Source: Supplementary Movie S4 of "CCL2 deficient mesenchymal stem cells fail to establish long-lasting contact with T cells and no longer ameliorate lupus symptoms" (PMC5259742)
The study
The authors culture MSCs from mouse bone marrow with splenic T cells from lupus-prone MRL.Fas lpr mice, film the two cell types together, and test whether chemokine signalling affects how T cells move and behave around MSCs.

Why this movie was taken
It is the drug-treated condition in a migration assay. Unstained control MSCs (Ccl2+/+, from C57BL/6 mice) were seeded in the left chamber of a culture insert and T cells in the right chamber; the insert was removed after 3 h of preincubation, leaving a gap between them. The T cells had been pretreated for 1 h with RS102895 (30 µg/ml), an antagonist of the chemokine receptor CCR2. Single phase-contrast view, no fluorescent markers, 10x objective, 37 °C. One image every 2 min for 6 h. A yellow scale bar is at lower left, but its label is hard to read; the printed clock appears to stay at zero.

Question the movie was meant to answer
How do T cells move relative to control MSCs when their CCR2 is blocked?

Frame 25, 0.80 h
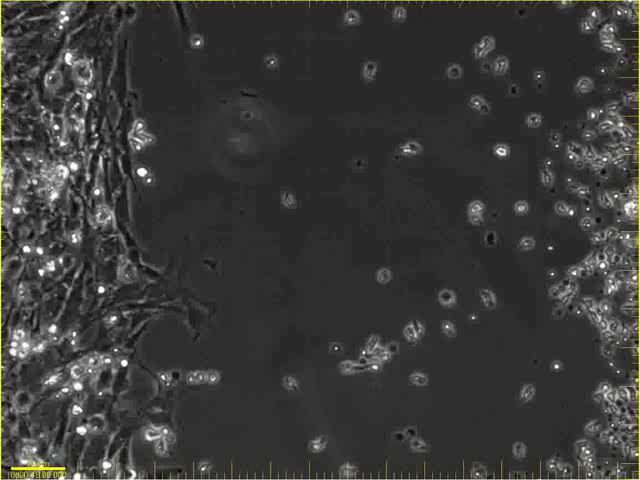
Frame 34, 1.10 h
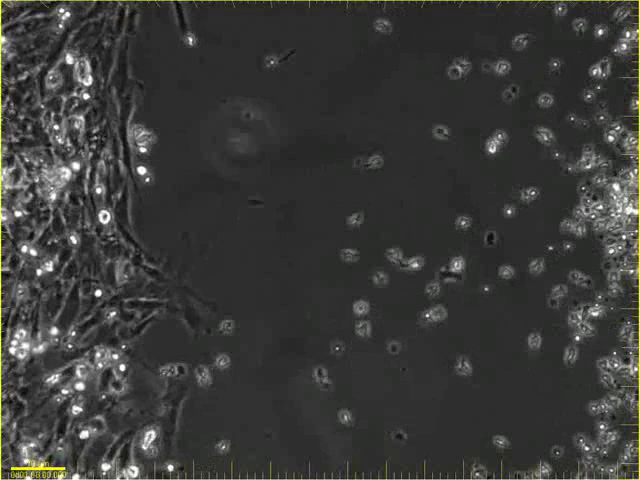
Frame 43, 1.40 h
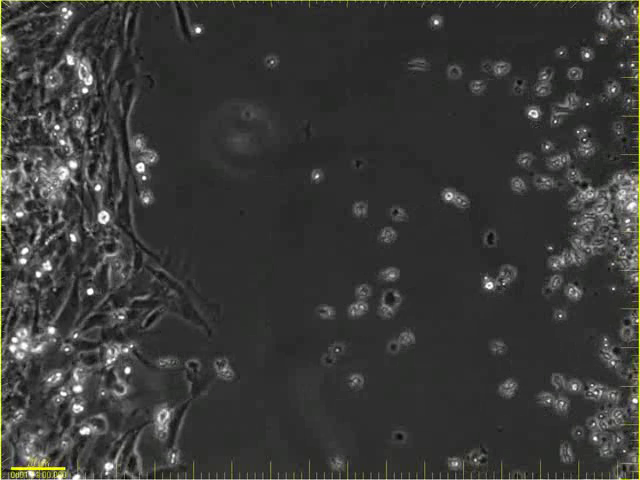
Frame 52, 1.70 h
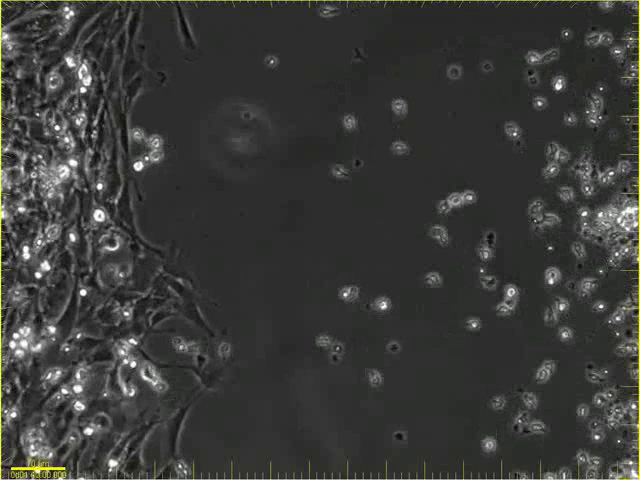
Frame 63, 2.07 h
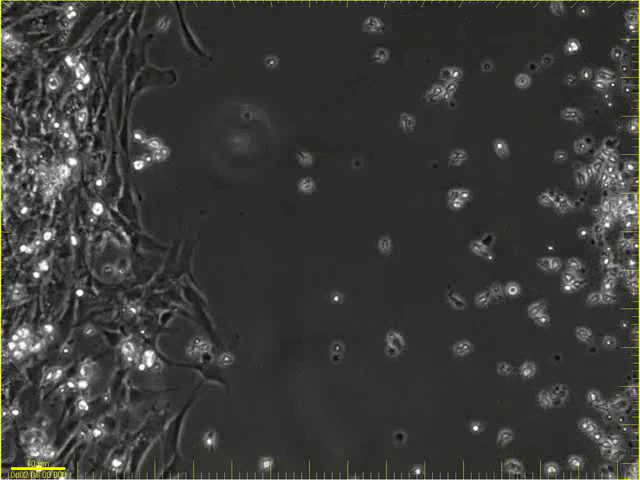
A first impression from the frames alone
The T-cell group at the lower MSC border seems to move into the sheet. Seen: the bright group compact against the lower border at 1.10 h becomes one or more elongated bright bodies at the edge by 1.20-1.53 h. Similar bent bodies then lie deeper in the sheet at 1.70-1.87 h, and a round-cell cluster is there by 2.03 h. The notes stop following this group after 1.10 h. Inference: T cells may have crawled over or beneath the MSCs. Lymphocytes are known from other work to crawl under stromal cells (pseudoemperipolesis), in systems where chemokine receptors take part. Seeing it with CCR2 blocked would mean that entry into the stroma does not need this receptor, and that counting cells in the gap and at the border underestimates association with MSCs. The alternative is rounding MSCs or resident round cells shifting within the sheet.

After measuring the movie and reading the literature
A large motile cell climbs onto stem-cell sheet
In the drug-treated culture, one unusually large bright cell, with one small round cell attached, crossed the gap, paused at the stem-cell edge and then moved across the sheet to a clump of round cells that was already there; this is a single event.

The first reader saw a T-cell group at the lower MSC border appear later inside the sheet. Followed frame by frame, the core is real but narrower: one large bright body, with one small cell attached, in one movie. It is in the open gap at frame 1, moves at about 11 µm/min to the border by frame 17, stays there until about frame 36, then moves across flat MSC material to a clump of round cells by frame 53. Drift is far too small to explain this.

Other parts do not hold. The traveller is two to four times the area of a typical gap object, attached bits included. Two of the small cells that gathered with it went back to the gap. The J-shaped body deeper in the sheet is a separate object that flattens away. The clump was largely present from the first frame.

Is this the usual fate of border cells here? No. Cells at the upper border stayed on the gap side in the frames sampled, and small cells in the lower bay were enclosed by MSC processes growing round them. None of the five other movies opened shows the whole sequence; only three share the design, and the control is too crowded to follow cells.

Above or beneath? Probably above, since the bright halo persists. But it is about 8% dimmer over the sheet than in the gap (195 against 211, p = 0.04, frames not independent), which counts mildly against, and there is no known cell beneath for calibration. Height is inferred, not seen.

What the cell is remains open. T cells were enriched by removing B220, Gr-1 and CD11c cells, to above 90%. An activated T blast is likely; another leukocyte is possible.

It does not show that entry is independent of CCR2. There is one cell, no stain, no check of blockade, and chance encounter is enough. The paper's Fig. 8a already shows that binding to MSCs is about halved, not abolished, by the antagonist. Fig. 5 counts a gap box only, so this event is not reported; Supplementary Fig. S3 uses the same kind of count for human MSCs. Attachment of activated human T cells to MSCs and passage under them is cited from 2008 work in PMC7937648, which I opened. What is left is a single instance of known behaviour, and a fair but minor caution about the gap count.

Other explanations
1) MSC rounding or resident cells shifting: excluded for the traveller, which starts mid-gap; fits the J-shape and perhaps a cell near (105,220) that becomes a bright ring in frames 18-30 with no visible arrival. 2) Crawling beneath MSCs: not supported, not excluded; the slight dimming is in its favour; 0.2-0.25. 3) Non-T cell: depletion used B220, Gr-1, CD11c, purity >90%; its size is unusual for these T cells, its speed is fast for a macrophage (established knowledge); 0.4. 4) Tight T-cell doublet or clump: possible at frames 16-27, less so later; 0.2, inside T-lineage. 5) MSC border advancing round a stationary cell: real for small cells in the lower bay; not for the traveller, which moves 75 px in 34 min. 6) Passive drift: unlikely, it pauses and reverses while neighbours move otherwise. 7) CCR2-independent entry as a mechanism: untestable with n = 1; chance encounter suffices.

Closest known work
Nearest opened: PMC7937648, which states that activated T cells adhere to MSCs within 4 h and 'transmigrate into them', citing Suva et al. 2008 J Cell Physiol, 'In vitro activated human T lymphocytes very efficiently attach to allogenic multipotent mesenchymal stromal cells and transmigrate under them' (title only; not opened). Same: T cells on or under MSCs within hours. Differs: human cells; here a CCR2 antagonist and a cell that probably stays on top. Left as new: only that one such event occurred in an antagonist-treated culture. PMC5259742 (source, opened): long MSC-T contacts, and residual binding under RS102895 (Fig. 8a). PMC3849145 (opened): CXCR4-driven migration of malignant B cells to stroma; search words gave nothing useful. PMC8254317 (listing only): CCR2-CCL2 axis in MSC-T interaction in lung disease.

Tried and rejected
An automatic brightest-blob tracker jumped to neighbours at about frames 14-15, 27 and from 53; positions were set by eye from enlarged sheets. Threshold area merges with the sheet at frames 28-34, 38 and from 52, so no size is given there. Linking the J-shape to the border group: rejected. Arrivals building the clump: rejected. Claim of an unchanged halo: withdrawn after the comparison in a check. More entries in the same movie: looked for at the upper border and lower bay, none found by climbing in (sampled frames, by eye). A body that dims at an MSC edge in S10, frames 80-118: origin unclear, not used. Three searches for crawling beneath MSCs gave no direct match in listings.

